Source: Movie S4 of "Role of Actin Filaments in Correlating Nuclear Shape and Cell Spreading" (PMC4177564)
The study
The authors measure cell area and nuclear projected area in cultured mouse mesenchymal stem cells under many conditions (gels of different stiffness, trypsin, cytoskeletal drugs, nuclear perturbations, external load) and ask how the two areas relate.

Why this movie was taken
It is part of a test of external compression. Cells were cultured for 8 h on coverslips coated with a low concentration of fibronectin (0.05 µg/ml), then a plano-convex glass lens was laid on top to press on them. Lenses of 0.97 g and 1.07 g were used; which one applies here is not legible in the caption. Recording began only after the lens was in place and the region of maximum pressure had been found, so the first moments of loading are missing. Images appear to be phase contrast, single panel, with no fluorescent marker. Floating particles are debris from earlier lens trials. The printed clock runs from 00:00:00 to 01:03:20 (read as h:min:s, about 40 s per frame). Scale bar 10 µm.

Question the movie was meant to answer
What happens, if anything, to the spread area and outline of the cell and its nucleus over time under a compressive load?

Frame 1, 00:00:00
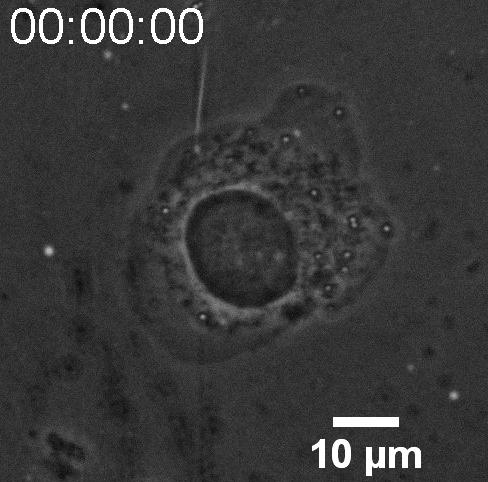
A single mouse mesenchymal stem cell is held between a fibronectin-coated coverslip and a glass lens. In adherent cells generally, integrins grip the fibronectin while actin polymerisation pushes the margin outward, and actomyosin tension and the cortex resist it. Actin over the nucleus, together with the lamin-supported envelope, helps set how flat the nucleus lies. Sparse fibronectin offers few anchorage sites, so spreading tends to be limited. The lens supplies flattening force from outside, which tests whether pressure alone can widen cell and nucleus, and whether the cell then holds, extends or retracts its edge.

The cell is already loaded, so this is not its resting shape. It spans roughly 40 µm, with a broad, thin, organelle-poor margin that bulges into a smooth lobe on one side. Mitochondria and other organelles probably make up the granular cytoplasm, densest on the lobe side of the nucleus; the small refractile spots are likely vesicles or lipid droplets. The nucleus is smooth, nearly round and about 17 by 18 µm, with an unbroken outline. Its large footprint and the weak halo at the cell edge fit a flattened cell, but without a pre-load frame I cannot say how much the lens contributed. A thin straight strand at one edge may be a retraction fibre.

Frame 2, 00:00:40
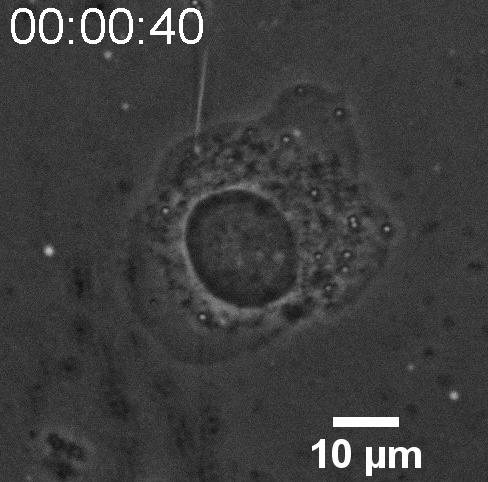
The cell holds its shape under the lens over these 40 s: the spread margin, the lobe and the smooth nuclear outline keep essentially the same positions, with no clear advance, retraction or blebbing. The fast elastic part of flattening, which in other cells takes seconds, was therefore probably over before recording began. The load now seems to be balanced, at least briefly, by cortical tension, cytoplasmic pressure and the stiffness of the nucleus. Slower responses, such as actin remodelling or adhesion turnover, could still follow over minutes.

Inside, the granular organelles between nucleus and lobe shift slightly, while most refractile vesicles stay within a fraction of a micrometre of where they were. This fits small, confined movements in a crowded cytoplasm, either thermal or motor-driven, rather than bulk flow toward the edge; slight focus change could add to it. The thin strand also stays in place, so it gives no sign of the edge pulling back.

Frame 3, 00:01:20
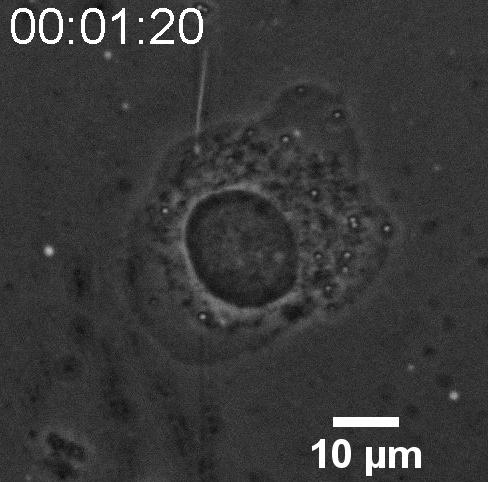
The cell and its nucleus still hold their spread shape under the lens. The thin margin, the lobe and the smooth nuclear outline show no measurable shift over these 40 s, with no blebs or ruffles. More than a minute into the recording, neither slow viscous creep nor active spreading is large enough to detect, which supports the earlier idea of a near-balance between the load and the resistance of the cell. The frames cannot tell whether cortex, adhesions or nuclear stiffness carries most of that load.

The cytoplasm stays mobile on a small scale: one vesicle in the lobe moves about 0.4 µm inward while its neighbours stay nearly still, and the organelle texture rearranges slightly. Vesicles moving independently point to local jiggling or short motor-driven steps, not cytoplasm being squeezed outward. Compression has therefore not frozen the interior, though such small movements alone cannot show that motors are active.

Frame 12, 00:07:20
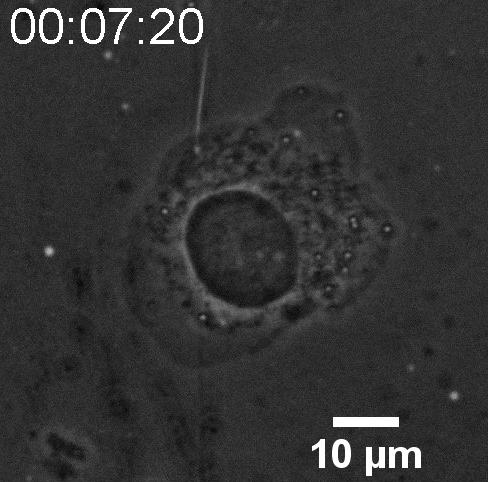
The cell begins to spread very slowly on one side. Over these six minutes the thin, organelle-poor margin opposite the lobe creeps outward by about 0.3 µm, while the margins beside the strand and on the organelle-rich flank stay within 0.05 µm of where they were. The step is small, but most points along that arc share it. At roughly 0.05 µm per minute it is far slower than typical lamellipodial protrusion. It could be actin assembly held back by sparse adhesion, or viscous creep of a thin edge under load; nothing here reports which. The nucleus keeps its smooth outline of about 17 by 18 µm, so this first spreading does not visibly flatten it further.

The mitochondria-like texture around the nucleus keeps rearranging. The vesicle near the lobe tip travels about 1.3 µm toward the cell body, losing contrast, and then returns, while the rim vesicle wanders by well under a micrometre. Such a return trip favours wandering in loosely held cytoplasm over lasting transport, including for the inward step noted earlier. The thin strand remains straight and fixed, giving no sign of retraction.

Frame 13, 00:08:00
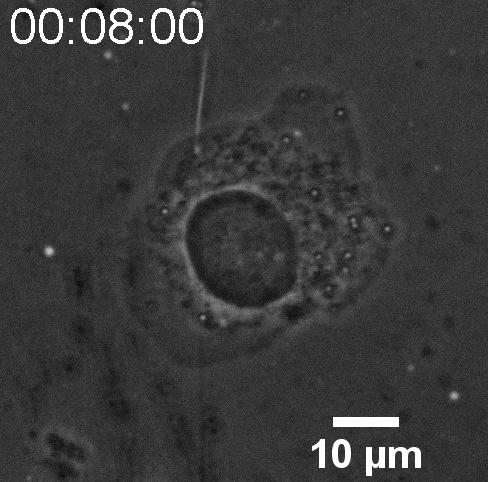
The cell and nucleus keep their spread shape under the lens for another 40 s. The nuclear outline overlaps its previous position, and neither the thin margin nor the lobe advances, retracts or blebs by a measurable amount. At the slow rate of the last six minutes the thin margin would move only a few hundredths of a micrometre here, so this interval cannot test whether its creep continues.

The cytoplasm remains locally mobile. Two vesicles in the lobe shift in roughly opposite directions, one about half a micrometre inward from the edge and the other about a third of a micrometre outward, while those beside the nucleus barely move. Squeezed-out fluid should carry neighbours the same way, so this again favours independent, confined motion, perhaps looser in the organelle-poor lobe. The mitochondria-like texture also rearranges without piling up at the edge.

The strand, earlier read as a possible retraction fibre, is so still that it could equally be a scratch or fibre on the glass, making it weak evidence about edge tension.

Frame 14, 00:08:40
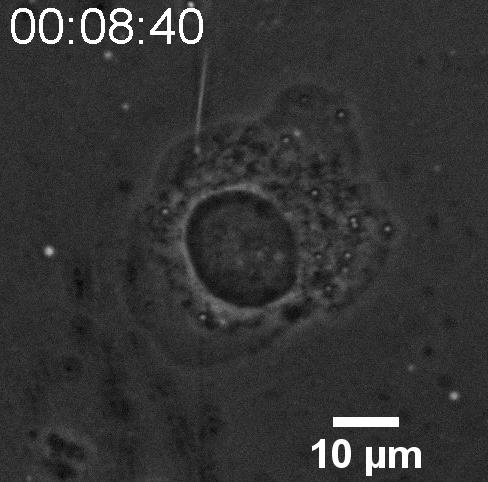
The cell and nucleus still hold their footprint under the lens over these 40 s. The nuclear outline overlaps its previous position, and the thin margin and lobe neither extend nor pull back measurably. The interval is too short to follow the thin margin's slow creep, so it neither supports nor weakens it.

The lobe cytoplasm remains the loosest part of the cell. The vesicle near its tip moves about 0.8 µm toward the cell body and loses contrast, perhaps by shifting in depth, while its neighbour moves only about a quarter of a micrometre the same way. The lobe edge does not follow, so this is not retraction. Loose confinement or a short motor-driven step could explain it.

Vesicles beside the nucleus barely move. Small bright spots inside the nucleus, possibly chromatin or nucleolar structures, also keep their spacing while the nearby organelle texture rearranges, so the nuclear interior shows no detectable deformation.

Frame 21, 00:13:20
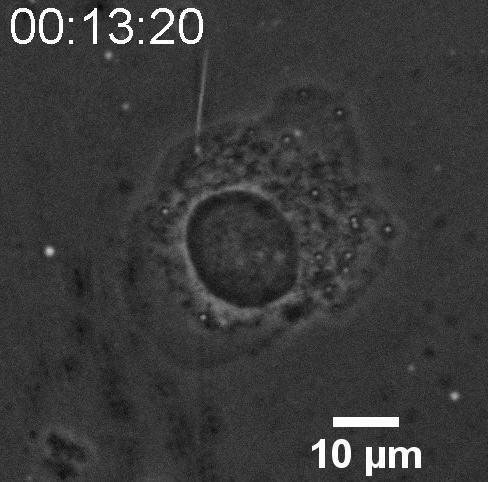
The cell goes on spreading slowly at its thin margin while its nucleus does not widen. The margin opposite the lobe gains another 0.2 µm or so in these five minutes and now lies about 0.65 µm beyond its first position; the margin on the other sides has moved at most about 0.1 µm. A steady rate of about 0.05 µm per minute on one side suggests net actin assembly or slow yielding where few organelles lie behind the edge, though actin itself is not visible. The lobe keeps its contour. The nuclear outline stays smooth and the bright spots inside it keep their spacing.

The vesicle near the lobe tip has come back outward by about 0.8 µm and regained contrast, undoing its earlier inward step. That reversal weakens the idea of sustained motor transport and favours wandering within a loose cytoplasmic mesh, including some movement in depth, though brief opposing motor steps remain possible. Its neighbour shifts only about 0.4 µm, and vesicles beside the nucleus barely move. The mitochondria-like texture rearranges without any net displacement toward the edge.

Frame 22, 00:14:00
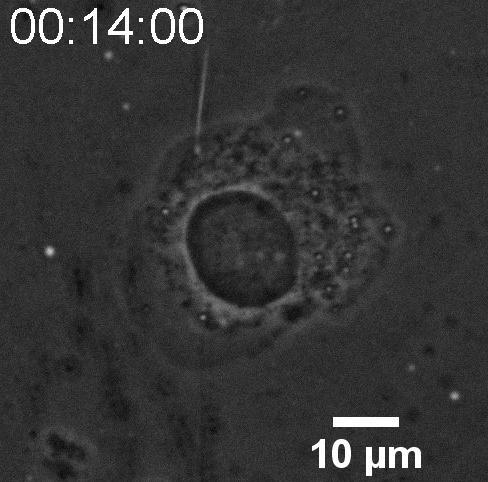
The cell and nucleus keep their footprint under the lens for another 40 s. The nuclear outline and its internal bright spots stay in register, and the margin and lobe show no measurable extension or retraction; the thin margin's creep is too slow to resolve in so short a time.

The visible change is inside the cytoplasm. Between the nucleus and the margin near the strand, the dark, mitochondria-like texture rearranges over about a micrometre, and one faint vesicle there can no longer be picked out, probably because it moved in depth or among the organelles. Most brighter vesicles beside the nucleus barely move, so the organelles are reshuffling locally rather than flowing together. Mitochondria bending or sliding on microtubules could do this, although passive jiggling or a slight focus change would look similar.

The vesicle near the lobe tip shifts only about a quarter of a micrometre, so its larger excursions are intermittent.

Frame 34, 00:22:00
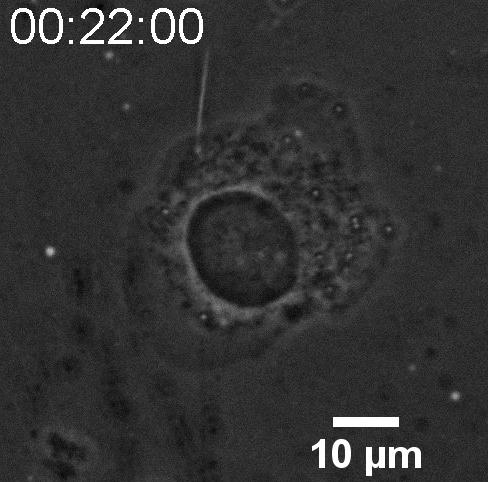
The cell widens its footprint in two places while the nucleus does not follow. The thin margin opposite the lobe creeps outward by about another 0.35 µm, and now lies roughly a micrometre beyond its first position. The lobe also starts to change shape: its shoulder on the side facing the strand becomes darker and more distinct and bulges outward by about 0.6 µm, while the lobe tip stays in place. Darker phase contrast there fits cytoplasm entering the shoulder or thickening it, perhaps where cortex or adhesion is weaker, but active protrusion would look alike. The rim vesicle on the opposite side of the lobe also shifts about 0.5 µm outward. The margin beside the strand stays put.

The nucleus keeps its smooth outline and its internal bright spots stay in register. Its outlined area is about 2% smaller than at the start, a slight drift in the opposite direction to the cell margin.

Several vesicles on the side of the nucleus away from the strand lose contrast while remaining nearly fixed. Debris on the glass stays equally sharp, so a change in the depth of the vesicles or in the cytoplasm around them is likelier than focus alone.

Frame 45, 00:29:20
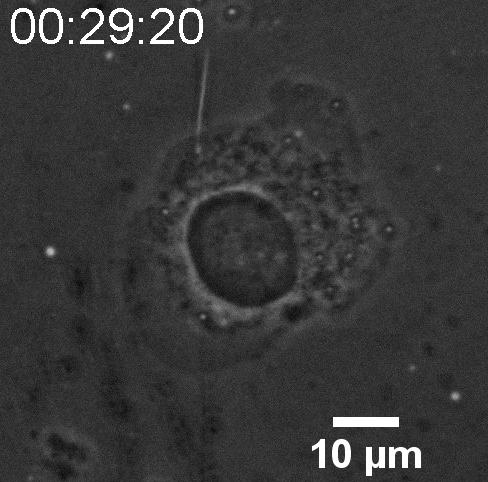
The cell continues to extend its thin margin and its lobe, now more than 29 minutes into the recording. The thin margin gains about another 0.35 µm, reaching some 1.4 µm beyond its first position, and the lobe's shoulder facing the strand bulges out by a further half micrometre or so and becomes a distinct corner. The lobe tip and the margin beside the strand stay in place, so the cell spreads locally instead of flattening evenly all round. Local differences in adhesion, cortex strength or actin assembly could choose these sites. The nucleus keeps its smooth outline and internal bright spots without widening.

The lobe's interior is still the most mobile cytoplasm. The vesicle near its tip fades early in the interval and does not reappear, probably by moving in depth, though fusion could look similar. Its neighbour along the rim ends about 0.7 µm closer to the tip, but it pauses and partly backtracks on the way, as expected for wandering in loosely held cytoplasm. Vesicles beside the nucleus stay nearly fixed, so their surroundings probably confine them more tightly.

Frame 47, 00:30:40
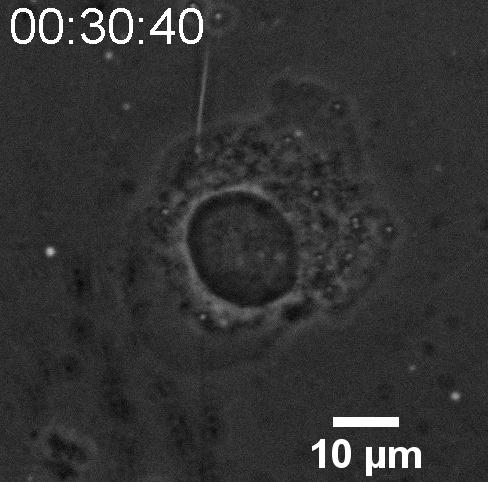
The cell and its nucleus hold their footprint under the lens for another 80 s. The nuclear outline and its internal bright spots stay in register, and the thin margin and lobe shoulder neither extend nor retract measurably. Their creep is slow enough that an interval this short would not reveal it.

The remaining vesicle along the lobe rim shifts about a third of a micrometre back toward the cell body, partly away from the tip it had been approaching. A reversal without any matching edge movement again favours wandering in loosely held cytoplasm over squeezed-out flow or sustained transport. On the side of the nucleus away from the strand, vesicles stay nearly fixed and on the whole as distinct as before. The mitochondria-like texture between nucleus and strand reshuffles locally without moving toward the edge.

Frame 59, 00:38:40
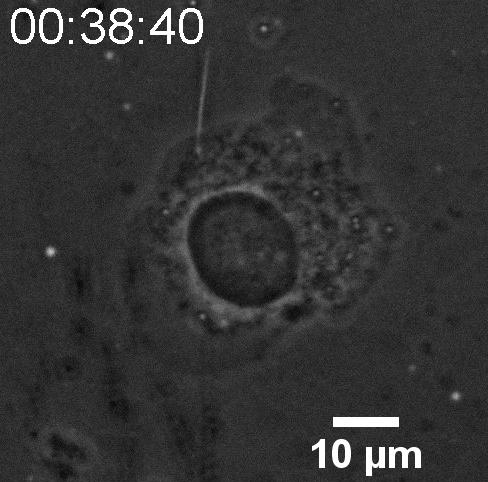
The cell keeps spreading at its thin margin, and organelles start to follow it. The margin opposite the lobe moves out by about another 0.3 µm, to roughly 1.7 µm beyond its first position, and the lobe shoulder facing the strand extends by about half a micrometre. On the thin-margin side a dark organelle clump, beside a bright vesicle and close to the nucleus, had been stationary and now shifts toward the advancing edge by close to a micrometre. Its neighbouring vesicle does not travel with it. That points to local transport, or to organelles filling the widened cytoplasm, and not to a uniform squeeze outward. The nucleus does not widen; its outlined area is about 3% smaller than at the start. Nuclei of spreading fibroblasts reach a limiting flattened shape that further cell spreading no longer changes (PMC8730821), which could apply here.

The lobe's remaining rim vesicle stays within a few tenths of a micrometre for most of the interval, then ends somewhat closer to the edge. Most vesicles beside the nucleus remain almost fixed while the mitochondria-like texture reshuffles around them.

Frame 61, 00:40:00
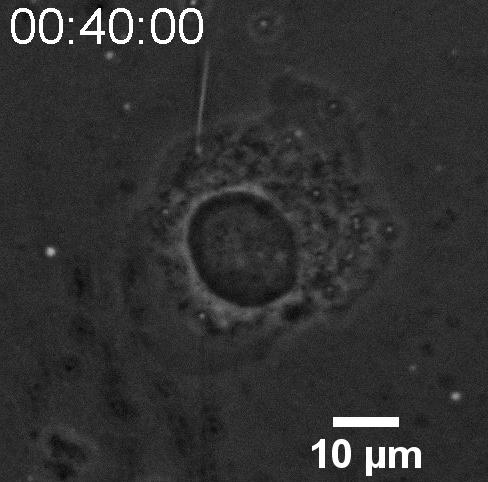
The cell changes little over these 80 s, apart from a continuing outward shift of a few tenths of a micrometre by the dark organelle clump on the thin-margin side. The nuclear outline stays in register, and the thin margin and lobe move too little to separate from measurement scatter, so the interval is too short to judge the slow spreading.

The lobe's remaining rim vesicle barely moves at first, then shifts about half a micrometre toward the cell body and becomes clearer, largely undoing its last outward step. The lobe edge does not follow it, which again favours intermittent wandering in loosely held cytoplasm, although a brief motor-driven step is possible.

Other vesicles beside the nucleus stay nearly fixed while the mitochondria-like texture between nucleus and strand reshuffles locally. Debris floating outside the cell dims as debris on the glass keeps its sharpness, so the floating particle has probably changed depth in fluid beside the cell.

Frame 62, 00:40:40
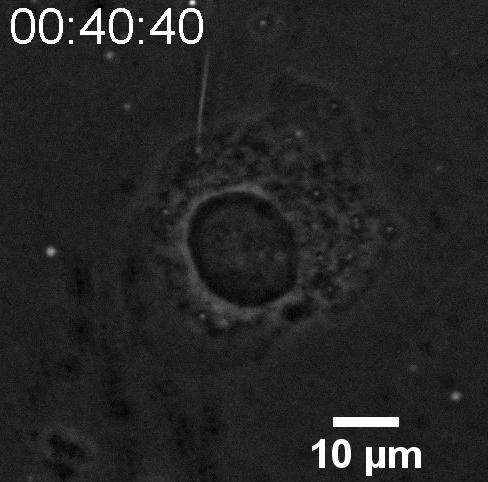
The cell and nucleus hold their footprint under the lens for another 40 s, with no measurable nuclear widening, edge advance, retraction or blebbing. The nuclear outline and the bright spots inside it stay in register; the thin margin's slow creep cannot be resolved over this time.

The lobe's rim vesicle shifts by less than a quarter of a micrometre, within its usual wandering. Vesicles beside the nucleus barely move, and a dark body pressed close to the nucleus, possibly a vacuole or dense organelle cluster, also stays in place. Around them, the mitochondria-like texture reshuffles slightly without net movement toward the edge, so the organelles still move locally within a steady cell shape. The background outside the cell darkens too, so the general dimming of cytoplasm and vesicles reflects illumination rather than thinning of the cell.

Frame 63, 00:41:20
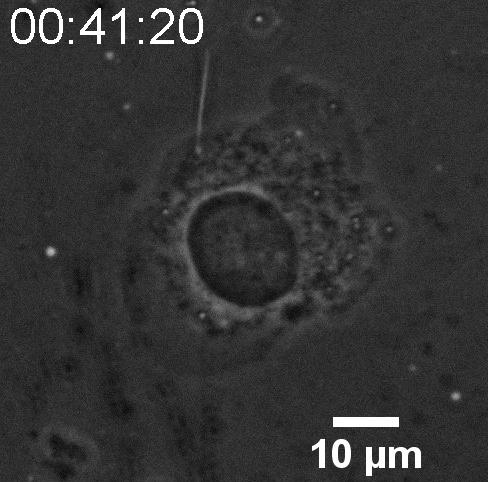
The cell and nucleus keep their footprint under the lens for another 40 s. The nuclear outline and the bright spots inside it stay in register, and neither the thin margin nor the lobe advances, retracts or blebs measurably. The cytoplasm regains brightness together with the background outside the cell, which supports illumination, not thinning, as the cause of the earlier dimming.

The lobe's rim vesicle shifts by less than a quarter of a micrometre, while vesicles beside the nucleus and the dark body next to it stay in place. A debris particle outside the cell moves nearly a micrometre in the same time, so at least some surrounding fluid remains mobile. The smaller vesicle steps fit confinement by crowded cytoplasm and cytoskeleton, although particle size and local flow could also account for the difference. The mitochondria-like texture reshuffles slightly, without net movement toward the edge.

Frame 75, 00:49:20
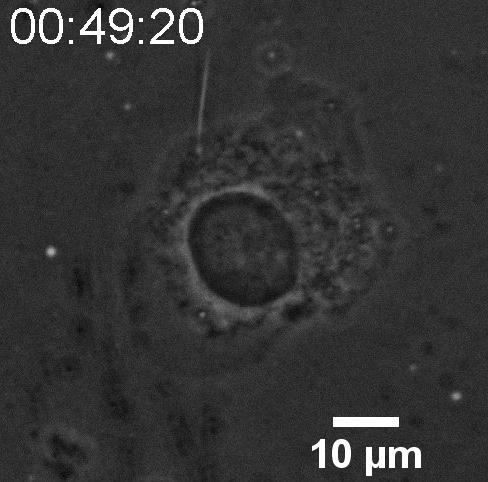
The cell still spreads at its thin margin, but more slowly, now more than 49 minutes into the recording. The margin opposite the lobe gains about 0.2 µm in these eight minutes, roughly half its earlier rate, and lies close to 2 µm beyond its first position. The lobe shoulder facing the strand adds a few tenths of a micrometre. Slowing could mean that anchorage or membrane tension is beginning to limit spreading, though neither is reported here. The nucleus does not widen.

The lobe's rim vesicle drifts about a micrometre toward the cell body over the first four minutes, then returns most of the way. This again fits wandering in loosely held cytoplasm, while most vesicles beside the nucleus barely move. Many lose contrast, by about a fifth on average, while debris on the glass loses little, so depth or composition may be changing as well as focus.

Outside the cell, a debris particle wanders back and forth, ending about 6 µm away near the lobe tip with wider rings, probably at a different depth. Fluid therefore still fills a gap beside the cell, so the lens is not pressed flat against the glass there. The cell could be helping hold it up, but so could other supports.

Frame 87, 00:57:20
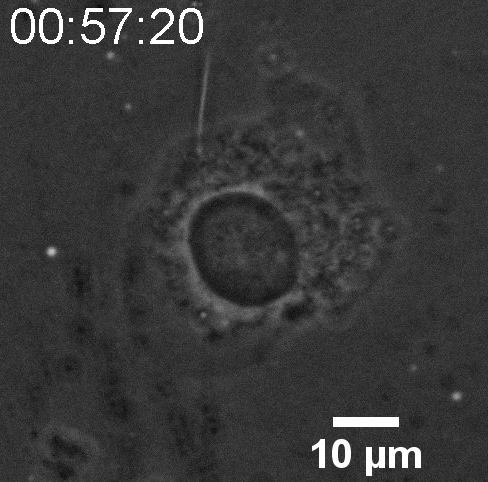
The cell adds only about another 0.2 µm at its thin margin, now more than 57 minutes into the recording, while the lobe shoulder has nearly stopped advancing. The margin lies about 2.2 µm beyond its first position, so spreading is slowing without reversing. The dark organelle clump on that side also moves outward by about another 0.4 µm and is separating from the organelles around the nucleus, as if the organelle-rich zone were extending toward the newly occupied margin. The nucleus keeps its smooth outline and internal bright spots without widening; its outlined area is close to 5% below the starting value.

The lobe's rim vesicle makes an excursion of about 0.8 µm early on and returns, then wanders by only a few tenths of a micrometre. Most vesicles beside the nucleus barely move while the mitochondria-like texture reshuffles around them. Several dim together at the end, as do debris rings and, slightly, debris on the glass, so a focus change is likelier than vesicle loss for that last step.

The debris particle near the lobe tip now stays within about half a micrometre, after travelling several micrometres earlier. It has probably stuck to glass or to the cell surface, so it no longer tests whether fluid moves freely there.

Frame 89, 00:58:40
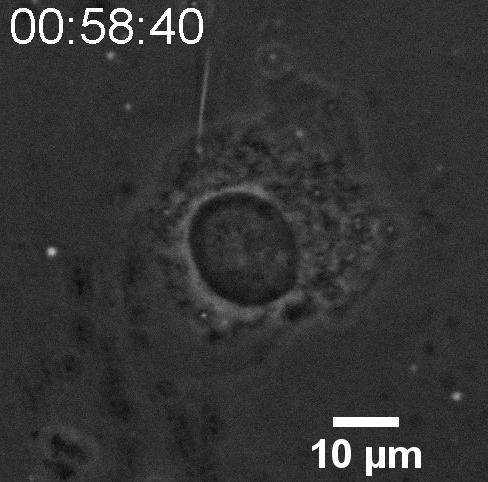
The cell and nucleus hold their footprint under the lens for another 80 s. The nuclear outline stays in register, and neither the margin nor the lobe advances, retracts or blebs measurably, which is expected now that spreading has become so slow.

The vesicles that dimmed together at the end of the last interval, including those in the lobe and on the side of the nucleus away from the strand, become more distinct again close to where they were. The rings around the debris particle at the lobe tip sharpen with them, so that fading was a focus change, not vesicle loss. Most of these vesicles remain much fainter than at the start, however, although debris on the glass is about as sharp as before; the long decline therefore probably reflects a change within the cell as well.

The mitochondria-like texture between nucleus and strand still reshuffles locally, without net outward movement. The debris particle keeps its position, which supports its being stuck.

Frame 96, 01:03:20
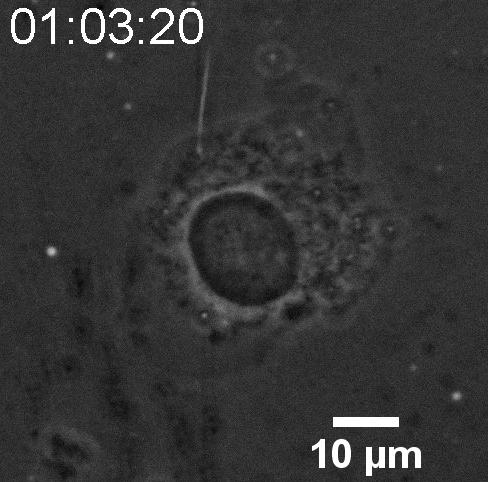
The cell reaches the end of the recording, just over an hour under the lens, having spread slightly on one side without clear retraction. The thin margin opposite the lobe moves less than a tenth of a micrometre in these last minutes and ends about 2 to 2.5 µm beyond its first position, with spreading much slower than in the first half hour. Part of that margin is now faint, having lost edge contrast gradually over the recording, which fits a thinning edge, though optical change could contribute. The nucleus remains smooth and its internal bright spots keep their spacing; it has not widened, and its outline is about 5% smaller in area than at the start.

The lobe's rim vesicle wanders by about half a micrometre and becomes clearer, most vesicles beside the nucleus barely move, and the mitochondria-like texture still reshuffles locally.

For this cell, sustained load came with slow local spreading and no nuclear flattening. The nucleus may already have been near its flattest shape, while sparse fibronectin perhaps limited how far the margin could go; spread area rises with fibronectin availability in several other cell lines (PMC9399860). Without pre-load frames or a measured force on the cell, initial flattening and load bypassing the cell both remain possible.

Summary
In adherent cells generally, adhesions, actin cortex and lamin-supported envelope resist an applied load, while actin assembly or passive creep can widen the footprint. This mesenchymal stem cell is already flat at 00:00:00, spanning about 40 µm around a 17 by 18 µm nucleus, and no blebs form through 01:03:20.

The cell spreads slowly and unevenly. The thin margin opposite the lobe creeps outward at about 0.05 µm per minute over the first half hour, then at about half that rate after 00:41:20, ending 2 to 2.5 µm farther out. From about 00:14:00 to 00:49:20 the lobe's shoulder facing the strand also bulges outward by 2.5 to 3 µm while the lobe tip stays in place. The other margins hold to within about 0.3 µm. The thin margin alone adds roughly 45 µm² to a footprint of about 1,300 µm², some 3 to 4%.

From about 00:30:00 a dark organelle clump near the nucleus follows the thin margin outward by about 2 µm. Most vesicles beside the nucleus remain confined, while the lobe's vesicles wander more widely.

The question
The movie answers this partly. Under sustained load the spread area rose by a few per cent through local creep, and nothing retracted clearly. The nucleus did not widen: its outlined area fell steadily from about 244 to 232 µm², near 5%, equal to about half a micrometre in diameter. Its outline stayed smooth. A gradual optical change could account for some of that decrease, so the firm result is no widening.

The movie cannot show how far loading itself flattened the cell or nucleus, because no pre-load frame exists. Nor can it show whether the creep is caused by pressure or by ordinary spreading, without an unloaded control and a known force on this cell. Two other compressed cells in the same study blebbed early in their recording, so this quiet response is not universal.

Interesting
1. The cell margin advances while the nuclear outline shrinks slightly, so the two areas part company here. In spreading fibroblasts nuclei reach a limiting flattened shape that further spreading does not change (PMC8730821), and this nucleus may have been near it. Slow volume loss or relaxation of flattening could explain the decrease. Confidence is high for the absence of widening, moderate for shrinkage, low for the cause. Test: image membrane, actin and nuclear volume in 3D, with and without load.

2. Vesicle contrast falls by more than half over the hour in many vesicles, while debris on the glass stays sharp; brief shared dips, as at 00:57:20, are focus changes. Vesicles may change depth or composition, or the cytoplasm may thin. Confidence is moderate that the change is in the cell, low for the cause. Test: z-stacks with lipid-droplet and lysosome dyes.

3. The organelle clump stays put for half an hour while the margin advances, then moves toward it although a neighbouring vesicle does not. Organelles may be carried by motors into newly spread cytoplasm instead of being squeezed there. Confidence is high for the movement, low for the cause. Test: label mitochondria and microtubules and inhibit kinesin or depolymerise microtubules under the same load.

